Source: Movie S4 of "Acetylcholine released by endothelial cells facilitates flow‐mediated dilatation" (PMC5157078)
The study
The authors cut open arteries from male Sprague-Dawley rats, pin them with the lumen side up, pass fluid over the intact endothelium, and image calcium to study how endothelial cells sense flow.

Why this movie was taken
It is part of the basic description of the response to flow, before the drug tests. The endothelium is loaded with the calcium indicator Cal-520/AM (brighter when calcium rises) and imaged by wide-field fluorescence, normally at 10 frames per second. Grey is one fixed average image of the recording, showing the cells. Green is overlaid and marks active calcium signal, obtained by subtracting each frame from the next, so it shows change rather than calcium level. Single panel. The movie begins at the onset of flow; the printed clock is in seconds. The sequence is played, rewound and played again at another speed (the caption says double speed, but a frame label reads x 0.5), so repeats are not new events. Scale bar 50 µm. The text does not say whether this artery is carotid or mesenteric; no drug is mentioned.

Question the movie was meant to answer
Once flow starts, where in the endothelium does calcium change, and how does that activity develop over space and time?

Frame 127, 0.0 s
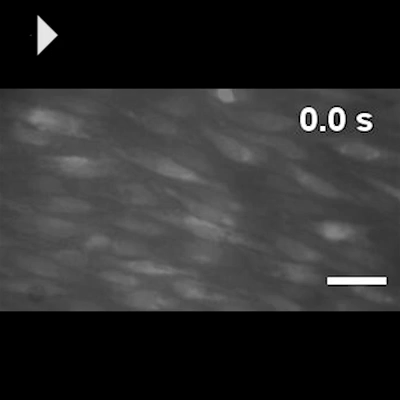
The endothelium is a single sheet of cells lining the artery, and it senses the drag of moving fluid and tells the underlying muscle how much to relax. In other work, flow acts on the glycocalyx, junctional complexes, ion channels and G-protein-coupled pathways. Calcium then rises through release from the endoplasmic reticulum by IP3 receptors, entry across the plasma membrane, or both, and helps activate nitric oxide synthase and other dilator pathways. In a companion carotid recording from this study, blocking muscarinic receptors with atropine removes the flow response, so acetylcholine receptors belong on that list. How neighbours pass signals is disputed: gap junctions and released ATP are the usual candidates, but work on rat mesenteric endothelium found little role for diffusion through gap junctions and proposed G-protein-coupled receptors in the receiving cell (PMC12243451). This experiment starts flow over the intact sheet and asks whether all cells answer together or whether certain cells answer first and recruit others.

The cells here are spindle-shaped and share a common slant, an orientation endothelium typically adopts along the direction of flow in the living artery. At the clock's zero no cell carries an active calcium signal, so no frame-to-frame rise is detectable yet. That does not mean calcium is at zero, because steady calcium cancels in the subtraction. Some cells look brighter than their neighbours, but this fixed image averages the whole recording, so the difference probably mixes dye loading, cell thickness, focus and average calcium, and does not identify early responders.

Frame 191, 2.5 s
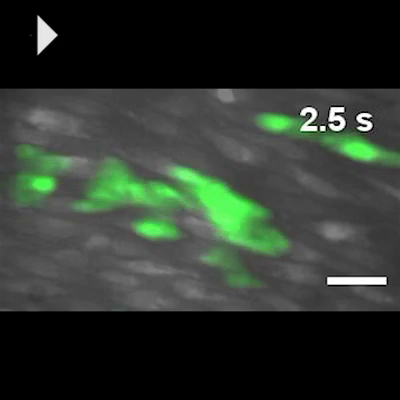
The endothelium answers flow after a delay and at scattered sites rather than as a uniform sheet. No cell shows a detectable calcium change for about 1.5 s. Then small signals appear in two cells roughly 95 µm apart, and at 1.8-1.9 s a third site starts some 30-50 µm beyond the active end of the second. The gap between these two fills by 2.0-2.1 s, producing a chain of active cells. By 2.2 s other cells well away from it have started too, and by 2.5 s there are multicellular clusters with silent cells between them.

The lag would suit a pathway that must build up IP3 before release becomes regenerative, though shear may also take time to establish. Separated starts suggest that some cells have lower thresholds; in rat carotid endothelium, cells of similar sensitivity to acetylcholine do sit in clusters (PMC4836367). The central chain therefore owes its length to at least two independent starts joining, not to one front. Neighbour recruitment may fill the gap, and in that study calcium spread quickly when several cells were activated together but took about 8 s to reach a neighbour from one. Some cells bright in the average image remain silent, so that brightness does not predict early response.

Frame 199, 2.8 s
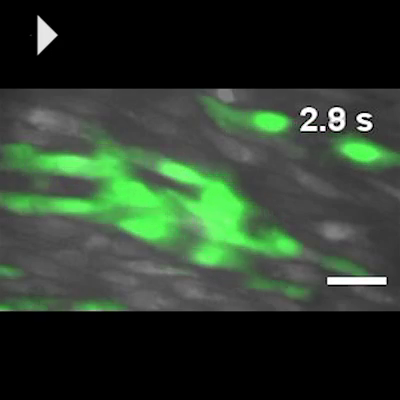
The endothelial response is spreading in two ways: active clusters fill in locally, while distant cells start on their own. The middle cluster, the cell just below it and the central chain join into one patch as cells between them begin to raise calcium. The patch's outer tip advances only about 10 µm in 0.3 s, roughly 35 µm/s, a pace that regenerative release within cells plus gap-junctional or ATP signalling could support. At about 2.7 s, new signals also appear in cells some 60 µm from the nearest active neighbour. They probably crossed their own threshold, though cells outside the field could have recruited them.

Some early responders are already leaving the rising phase. A cell in the far cluster, strong at 2.5 s, is almost silent by 2.8 s while the cells flanking it strengthen. Its calcium has probably slowed or levelled off rather than returned to rest, since the subtraction hides a plateau.

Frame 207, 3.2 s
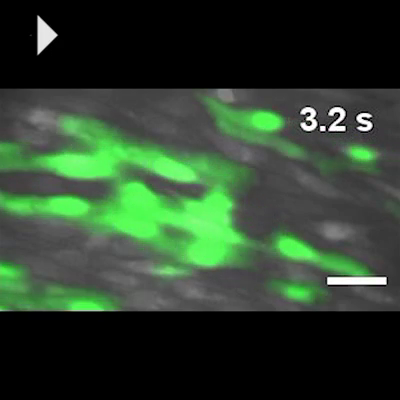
The response is now growing mostly by recruitment at the edges of active clusters. A cell on the upper-left flank of the large patch becomes active along its length; its front advances about 25 µm in 0.4 s, less than a typical cell length, so this could be one regenerative release wave inside a single cell. Dimmer signals also appear in cells beside the patch, including one just below it from about 3.0 s, consistent with neighbour-to-neighbour signalling or simply later threshold crossing.

A narrow quiet strip now runs between active neighbours, but it is not unresponsive. The central chain began here at about 1.6 s, and the strip's cells kept rising until about 2.8 s. They have answered and stopped rising, probably reaching a plateau or beginning to decline, while later responders on both sides are still climbing.

Along the chain's outer end, the inner link falls quiet while the cells beyond strengthen, as a passing rise would leave behind. The separate far-right cell fades to an oval core, probably its thick nuclear region, where calcium may rise later than in the thin periphery.

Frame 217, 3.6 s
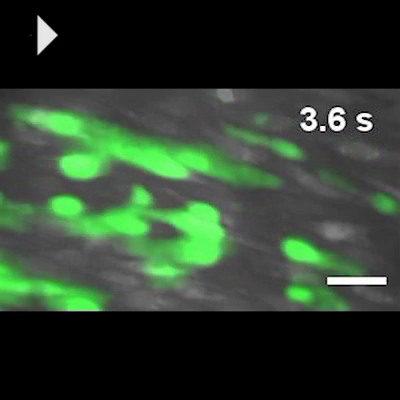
The rising phase is now moving through the sheet: calcium is still climbing at the margins while many first responders stop rising, so the large patch splits into separate bands with quiet cells between. The upper-flank signal extends about 40 µm outward at one end and 25 µm at the other in 0.4 s. At 60-100 µm/s, this suits release within elongated cells better than slow cell-to-cell diffusion, though recruitment may contribute. The lower-left cluster also strengthens, and a cell beyond the fading far-right one becomes active.

Within cells, signal lingers in the oval core. Two left-hand cells lose their extensions but keep probable nuclear regions, and the upper-right cell does the same before almost vanishing. In the band's right-hand cell, dim signal comes first and the core brightens later, supporting the earlier suggestion that the nuclear region lags. Calcium may enter the nucleus with delay, but greater thickness, which gives more dye signal, could also prolong it. Silent cells may hold raised calcium.

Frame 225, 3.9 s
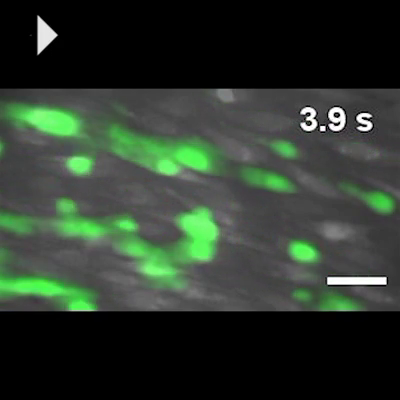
The sheet is passing from recruitment into a phase where most responding cells have nearly finished their rise, so clusters break up and signal retreats into the cell cores. A small cell above the middle cluster fades at 3.7 s and is silent by 3.9 s, as does the thin bridge to its right. The upper band's central cell shrinks to a small core with dim signal behind it. The lower-right cell loses its tail.

New activity is patchy. The cells along the patch's lower edge strengthen, and at the lower right one cell fades as its neighbour rises, consistent with handover or simply staggered thresholds.

In the far-right cell, signal in the extension shifts about 15 µm toward the core, which brightens, at roughly 50 µm/s. The outermost cell of the upper band also brightens at its core. Thickness alone would not delay the core, so this favours a travelling release wave, slower nuclear calcium entry, or both. Quiet cells may still hold raised calcium.

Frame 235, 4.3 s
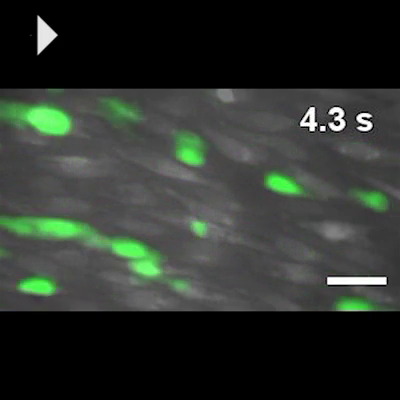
Most of the responding endothelium has now finished its fast calcium rise, leaving late responders mainly at the sheet's edges and along the lower-left chain. The middle cluster loses its lower part by 4.2 s and shrinks to one small core, while several isolated cores fall silent. They have stopped rising, but may still hold raised calcium.

In the late cells, the rise moves from the periphery into the core. One upper-right cell shows this best: its trailing extension goes quiet, its core brightens, then weak signal enters the opposite extension. The active zone shifts about 15-19 µm in 0.4 s (roughly 40-50 µm/s), as expected for regenerative store release crossing one cell. In the chain, a diffuse signal likewise sharpens into a bright oval, probably reflecting delayed nuclear filling, though wide-field imaging cannot separate nucleus from overlying cytoplasm.

Recruitment continues weakly. Faint activity appears beyond the fading upper band, and a dim link develops between chain cells, consistent with neighbour signalling or later threshold crossing.

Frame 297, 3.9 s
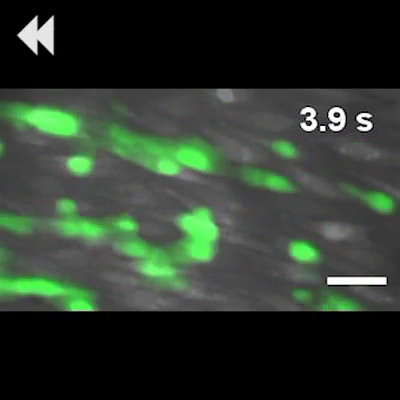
The endothelium's first calcium rise is running out by 5.9 s, leaving only a few late cells at the left and lower-right margins. The busy sheet at 3.9 s is the rewound recording, not a second response.

The late cells repeat the periphery-to-core sequence. An upper cell is faint at 4.3 s, active along its length at 4.7 s, reduced to an oval core by 5.2 s and silent by 5.9 s, so its rise lasts roughly 1-1.5 s. Recruitment still passes locally: on the right, activity shifts from one cell to the strip alongside it, and about 30 µm below the fading chain new cells start by 5.2-5.5 s, consistent with neighbour signalling or higher thresholds. A right-hand cell bright in the average image but silent at 4.3 s responds from 4.7 s, so silence earlier could simply mean delay.

The middle patch shows no second rise by 5.9 s. Its cells may be holding a plateau or slowly declining, perhaps because IP3 receptors have inactivated or stores have partly emptied.

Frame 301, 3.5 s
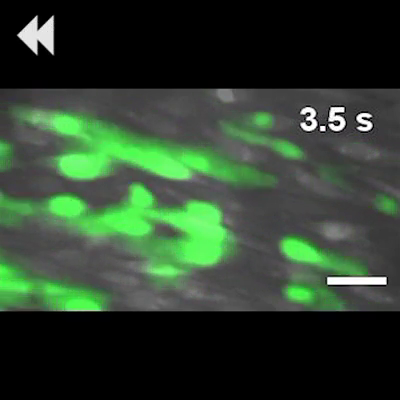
The endothelium is not reversing its response: the recording is running backward, so there is no new event. In true order, from 3.5 to 3.9 s, cells finish their calcium rise one by one while neighbours are still starting.

The lower-right cell stops rising along its roughly 40 µm extension within 0.2 s, yet its oval core stays active to 3.9 s. The far-right cell shows signal gathering in the extension as its core brightens. Both fit peripheral release followed by slower filling of the nuclear region, although greater thickness could make the core's signal more detectable.

Around the quiet gap in the middle cluster, the upper bridge and small cell above it stop rising while the lower-left rim strengthens. Activity thus appears in cells alongside, consistent with neighbour-to-neighbour signalling or staggered thresholds. The gap itself began as the flank of the lower oval early responder, which had been rising since about 2.2 s, and it widens as further responders stop. By 3.9 s it is made of cells that have already responded and may still hold raised calcium.

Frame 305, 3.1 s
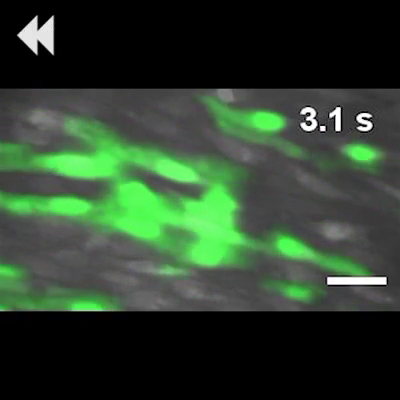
The recording is still rewinding, so this is the earlier stretch, 3.1 to 3.5 s in true order, in which recruitment and completion overlap. Several cells repeat the periphery-to-core sequence. In the upper band, the leftmost cell has only diffuse signal in its extension at 3.1 s and a bright core by 3.5 s. The lower-right cell's extension strengthens until about 3.3 s and then starts to dim, while its core stays bright. Thickness alone would not make the upper-band extension lead, so travelling store release, delayed nuclear filling, or both seem likely there.

Beside the upper-right cell, whose signal contracts to a small core, the adjoining strip brightens at its own core. That fits neighbour-to-neighbour signalling, but staggered thresholds would look the same. The large patch meanwhile loses its link to the upper band by 3.5 s, because the linking cells stop rising. The quiet strip between patch and band belongs to the same completion phase: its cells were among the first to respond, before this stretch, and they show no second rise although neighbours on both sides are active. They may be refractory, or still holding raised calcium.

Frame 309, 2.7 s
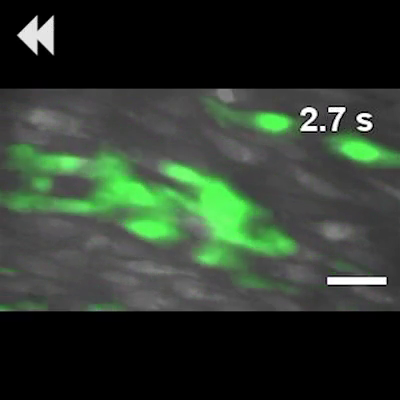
The rewind now shows the recruitment phase, 2.7 to 3.1 s in true order, when separate active groups merge. The lower oval cell is already dimly joined to the cluster above it at 2.7 s, but a quiet cell still separates it from the central chain. That cell begins to rise during this stretch and closes most of the gap by 3.1 s, consistent with neighbour-to-neighbour signalling or simply staggered thresholds.

The chain's outer end does not grow only by a travelling front. Faint signal is already present about 35 µm beyond its tip at 2.7 s, and the gap then fills. That cell, or a distant part of it, probably began rising independently.

The lower-right cell follows the periphery-to-core order, going from a dim extension to a bright core. In the upper band a bright core is active before signal appears along the adjoining strip. That strip probably belongs to the next cell, whose own core brightens only from about 3.0 s, so this looks like a later neighbour joining rather than release travelling from core to periphery. In the left-hand gap, a small spot goes quiet by 2.9 s.

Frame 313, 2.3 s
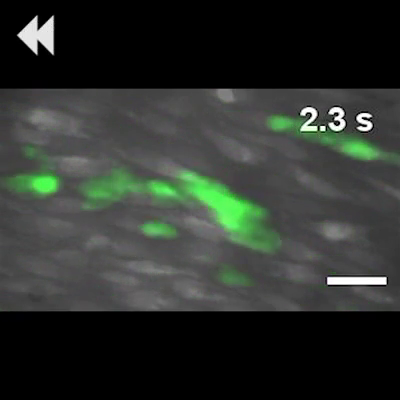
The sheet is moving from isolated early responders to recruitment around them; in true order this is 2.3 to 2.7 s, since the movie is still rewinding. The far-left responder has a bright core at 2.3 s that is fading fast by 2.7 s, while cells directly above and below it become active. Neighbour-to-neighbour signalling would give this handover, though staggered thresholds could too. The small spot noted earlier in the left-hand gap is this cell's fading core, so it does not show late activity in the silent area beside it.

Recruitment also fills inward: a cell below the central chain is already rising alone at 2.3 s, and the cell between them joins by 2.5 s.

Core order varies. The upper-left cell is active in its extension before its core, but the lower oval and upper-right cells show cores first and wider signal later. Release may therefore start at different sites, although thick cores are easier to detect.

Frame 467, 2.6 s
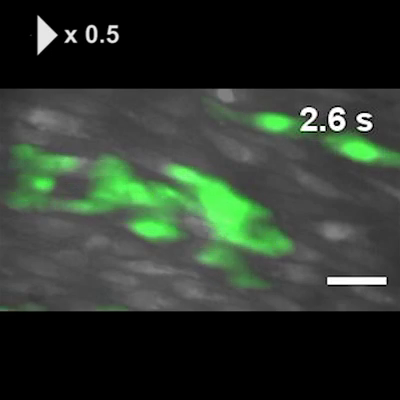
The endothelium is being replayed from flow onset, so 0.0 to 2.6 s is the same response, not a second one. The sheet is still silent at 0.5 s, as before, which again fits a lag while shear establishes or IP3 builds toward regenerative release. At half speed the starts are easier to separate: the central chain begins at its inner part at about 1.6 s and independently near its outer part at 1.8-1.9 s, and the two join by 2.0-2.1 s.

Between 2.3 and 2.6 s the chain grows at both ends, by about 12-14 µm each (roughly 40-47 µm/s). Growth in both directions along the cells' axis suits regenerative release passing through and between elongated cells. Because the chain has more than one start and the direction of flow is not marked, it does not tell whether a messenger carried downstream takes part, and staggered thresholds could also extend both ends.

A cell bright in the average image is still silent between the chain and the lower oval responder, so neither dye brightness nor contact has brought an early rise there. Faint signals at the lower field edge suggest that responding cells extend beyond the imaged area, so some apparently isolated edge starts could have been recruited from outside.

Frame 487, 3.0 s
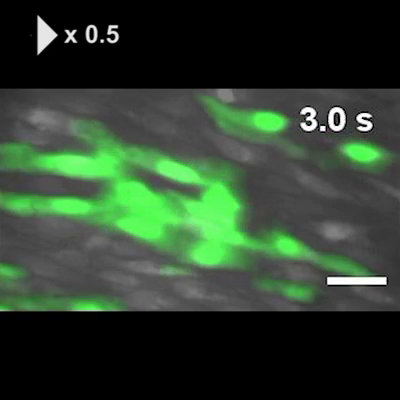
The endothelium repeats its recruitment phase, and separate clusters merge mainly because late cells between them begin their calcium rise. The cell bright in the average image, between the chain and the lower oval responder, becomes active by 2.9-3.0 s, so it was delayed rather than unresponsive. Signals from its active neighbours could have brought it to threshold, or its own IP3 may simply have built up more slowly. The strip below the upper band is at the opposite stage: the chain began there, and its rise ends at about 2.8 s, just as the cells around it join. Early starters are thus already finishing inside the growing patch.

As recruitment proceeds, the chain's upper-right flank stops rising while activity develops beyond its outer end. Just below the patch, diffuse signal gives way to a bright core, consistent with release travelling inward or delayed nuclear filling.

At the lower-left field edge, signals strengthen in several cells from about 2.7 s, supporting a response that continues outside the imaged area.

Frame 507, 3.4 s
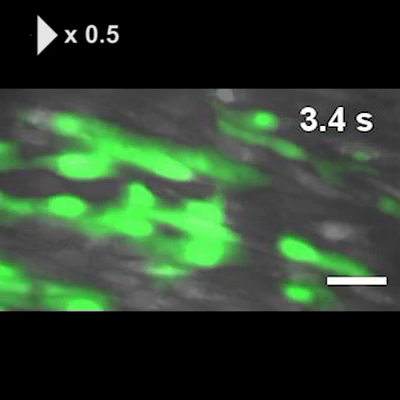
The sheet is both recruiting and finishing in this replayed stretch, and the quiet patches within the active region are mainly cells that answered early. Inside the large patch, a small area on the flank of the lower oval responder, already past its strongest rise at 3.0 s, fades steadily to a faint signal by 3.4 s while cells around it keep rising, so it has probably approached a plateau. The strip above, part of the chain's starting point, finished before this stretch and shows no second rise; it lengthens as the active flank at its outer end stops rising too.

The upper band gains about 20 µm at each end in 0.4 s (roughly 50 µm/s), consistent with regenerative release along elongated cells plus some coupling. In its middle cell the core is already bright while the extension strengthens afterwards, which suggests that release need not run from periphery to core, although an overlapping neighbour could contribute.

A new cell starts at the right field edge at about 3.3 s, roughly 50 µm from the fading far-right cell. That gap suits its own later threshold or recruitment from outside the field.

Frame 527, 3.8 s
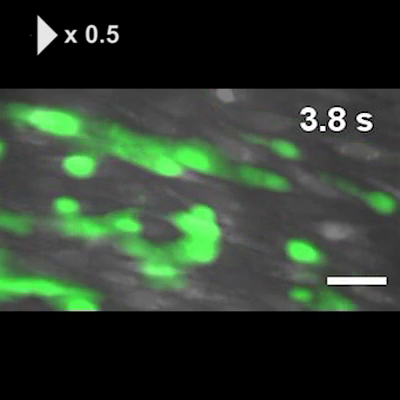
The endothelium is dividing into cells that are finishing their calcium rise and cells still passing it along their length. The right-edge cell now shows a thin active extension running back about 50 µm toward the upper-right strip, in line with diffuse signal already there at 3.4 s. My suggestion that its gap implied a separate threshold or outside recruitment is therefore weakened: the cell probably reaches close enough for its neighbour to trigger it, by whatever route neighbours use.

Core signals also seem to have two origins. On the left, two active zones shorten around fixed centres, from about 60 to 40 µm and 50 to 25 µm long, which a slowing rise that lasts longest in the thickest part of the cell could explain. In the outermost upper-band cell, by contrast, the core brightens and enlarges as its link to the band dims, favouring travelling release or delayed nuclear filling. The small cell above the middle cluster goes from strong to almost silent in 0.4 s, so its rise ends quickly, though its calcium may stay high.

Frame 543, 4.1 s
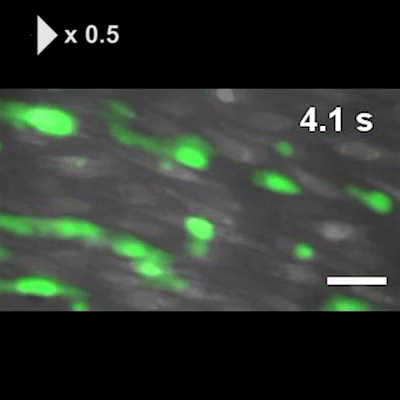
Each endothelial cell now seems to end its calcium rise on its own schedule, even when pressed against a neighbour that is still rising. In the upper band, two cores lie side by side: the lower one dwindles to almost nothing by 4.1 s, while the upper one stays bright as its extension thins. Gap-junctional coupling, if present, therefore does not lock neighbours in phase. IP3 receptor inactivation, local store depletion or calcium removal within each cell could set the end of the rise, though these frames cannot separate them.

The late front keeps moving. Along the lower-left row, a dim gap of roughly 20 µm fills until the cells form a nearly continuous active line, while the two cores just above fall silent. One cell in this row turns from diffuse signal into a bright oval, again suggesting inward release or delayed nuclear filling. Faint activity also starts above the upper band from about 3.9 s, so recruitment has not ended. Silent cells may still hold raised calcium.

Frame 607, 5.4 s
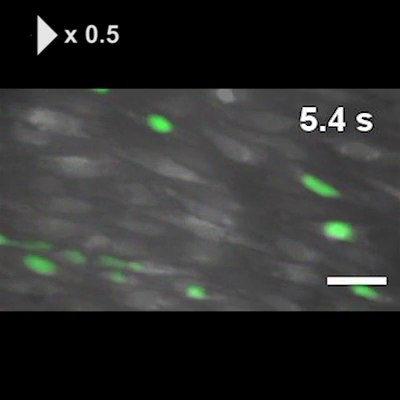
The endothelium's last rises are finishing, while a few cells beside the spent ones begin theirs. In the lower-left row, three cores stay active until about 5.1 s, then collapse almost together by 5.3-5.4 s. My last note's claim that each cell ends on its own schedule is therefore too broad. These three began over a span of about 0.6 s (3.4 to 4.0 s), so similar start times do not explain the shared ending; coupling between them, or a common limit such as IP3 falling, might. As they fade, a cell about 30 µm below turns from diffuse signal into an oval core. On the right, a strip becomes active alongside a strong core and outlasts it, so the two overlap before activity passes on, as neighbour recruitment or staggered thresholds would produce.

The late upper cell is active over roughly 80-100 µm at 4.7 s, then contracts to a 25-30 µm core by 5.2-5.4 s, again fitting delayed nuclear filling or longer detection in the thickest region. Near the lower edge, a small signal shifts only about 13 µm in 1.1 s, much slower than earlier fronts and perhaps reflecting diffusion or weak release. The central cells show no second rise.

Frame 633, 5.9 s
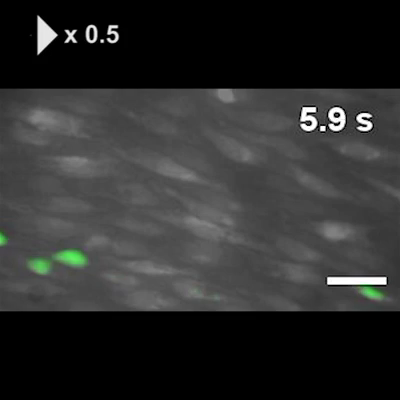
The endothelium's first response to flow is almost complete: by 5.9 s calcium is still rising detectably in only a few cells at the lower-left and lower-right margins, with no second rise elsewhere. Silent cells may still hold raised calcium.

At lower left, a cell changes from faint, diffuse signal to a bright oval about 25-30 µm long over roughly 0.4 s, as the thin extensions nearby go quiet. Release travelling inward, or delayed nuclear filling, would give this order. Its left neighbour then weakens and shrinks by about a third, so adjoining cells rise in overlapping, staggered turns, through coupling or different thresholds.

On the right, the cell bright in the average image stops rising by about 5.7 s and the strip above it by 5.8 s. They are separate cells some 35-40 µm apart, so this near-common ending says nothing about the earlier handover to the strip from the core beside it, which had already finished by about 5.0 s. The strip contracts around its middle rather than sweeping to one end, as expected if the rise slows throughout the cell and stays detectable longest where it is thickest.

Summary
The endothelium turns the drag of flow into calcium signals that, in other work, drive nitric oxide and other dilator pathways. Here the sheet stays silent for about 1.5 s after flow starts. Two cells some 95 µm apart then begin to raise calcium, a third site follows at 1.8-1.9 s, and by 2.5 s several separate clusters are active. From 2.5 to 3.4 s the clusters grow at their edges, cells between them join in, and the middle groups merge, while distant cells start separately. The first starters are already finishing by 2.7-2.8 s, and from about 3.5 s many cells stop rising, so by 3.9 s the merged patch has broken into bands and cores. Activity lingers toward the margins, and by 5.9 s only a few lower-left and lower-right cells are still rising, with no second rise elsewhere. About two thirds of the imaged area shows a detectable rise. Regenerative IP3-receptor release with some neighbour signalling probably explains this, but is not tested here. In a companion carotid recording atropine removes the flow response, which points to muscarinic receptors upstream. Silent cells may hold raised calcium: in another companion carotid recording the field's average calcium stays high for many seconds after its first peak, although a single cell can fall quickly and oscillate. The rewind and replay show the same response.

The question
Calcium changes first in scattered endothelial cells, not uniformly. Activity then spreads locally, merges, and passes broadly toward the field margins as early responders finish. The movie answers the where and when partly. The silent sheet at 0.0 s, the separate starts at 1.5-1.9 s, the merged patch at 3.1-3.4 s, the broken pattern at 3.9 s and the few late cells at 5.9 s show the sequence clearly. They do not separate cell-to-cell recruitment from staggered thresholds, or store release from calcium entry. Because only change is shown, plateaus and recovery are invisible. One field, one flow onset and no no-flow control in this recording also limit how general the pattern is.

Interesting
1. In several cells the thin extension is active before the oval core (upper band, 3.1-3.5 s), though some show the core first. This could mean peripheral release with delayed nuclear filling, or variable release sites. Confidence is moderate for the order and low for the cause. Confocal imaging with a nuclear calcium sensor would test it.

2. A quiet cell can be spent, delayed or unresponsive. The strip that looks silent between active neighbours at 3.0-3.4 s is where the chain began, rising from about 1.6 to 2.8 s. A cell between the chain and the lower oval responder joins only at 2.9-3.0 s, and a right-hand cell bright in the average image only at about 4.6 s. I am fairly sure of these timings, unsure why they differ. Clusters of cells with similar acetylcholine sensitivity are known in rat carotid endothelium (PMC4836367). Repeated flow onsets, low-dose acetylcholine mapping and uniform IP3 uncaging would test whether the same cells lead.

3. The central chain is assembled from at least two starts that join by 2.0-2.1 s, then grows at both ends at roughly 40-47 µm/s (2.3-2.6 s). This could be local recruitment or staggered starts, and confidence in true cell-to-cell spread is low. In rat mesenteric endothelium, spread depended on receptors in the receiving cell rather than on gap-junction diffusion (PMC12243451). Reversing flow, triggering one cell without flow, or adding apyrase or atropine would help separate the routes.

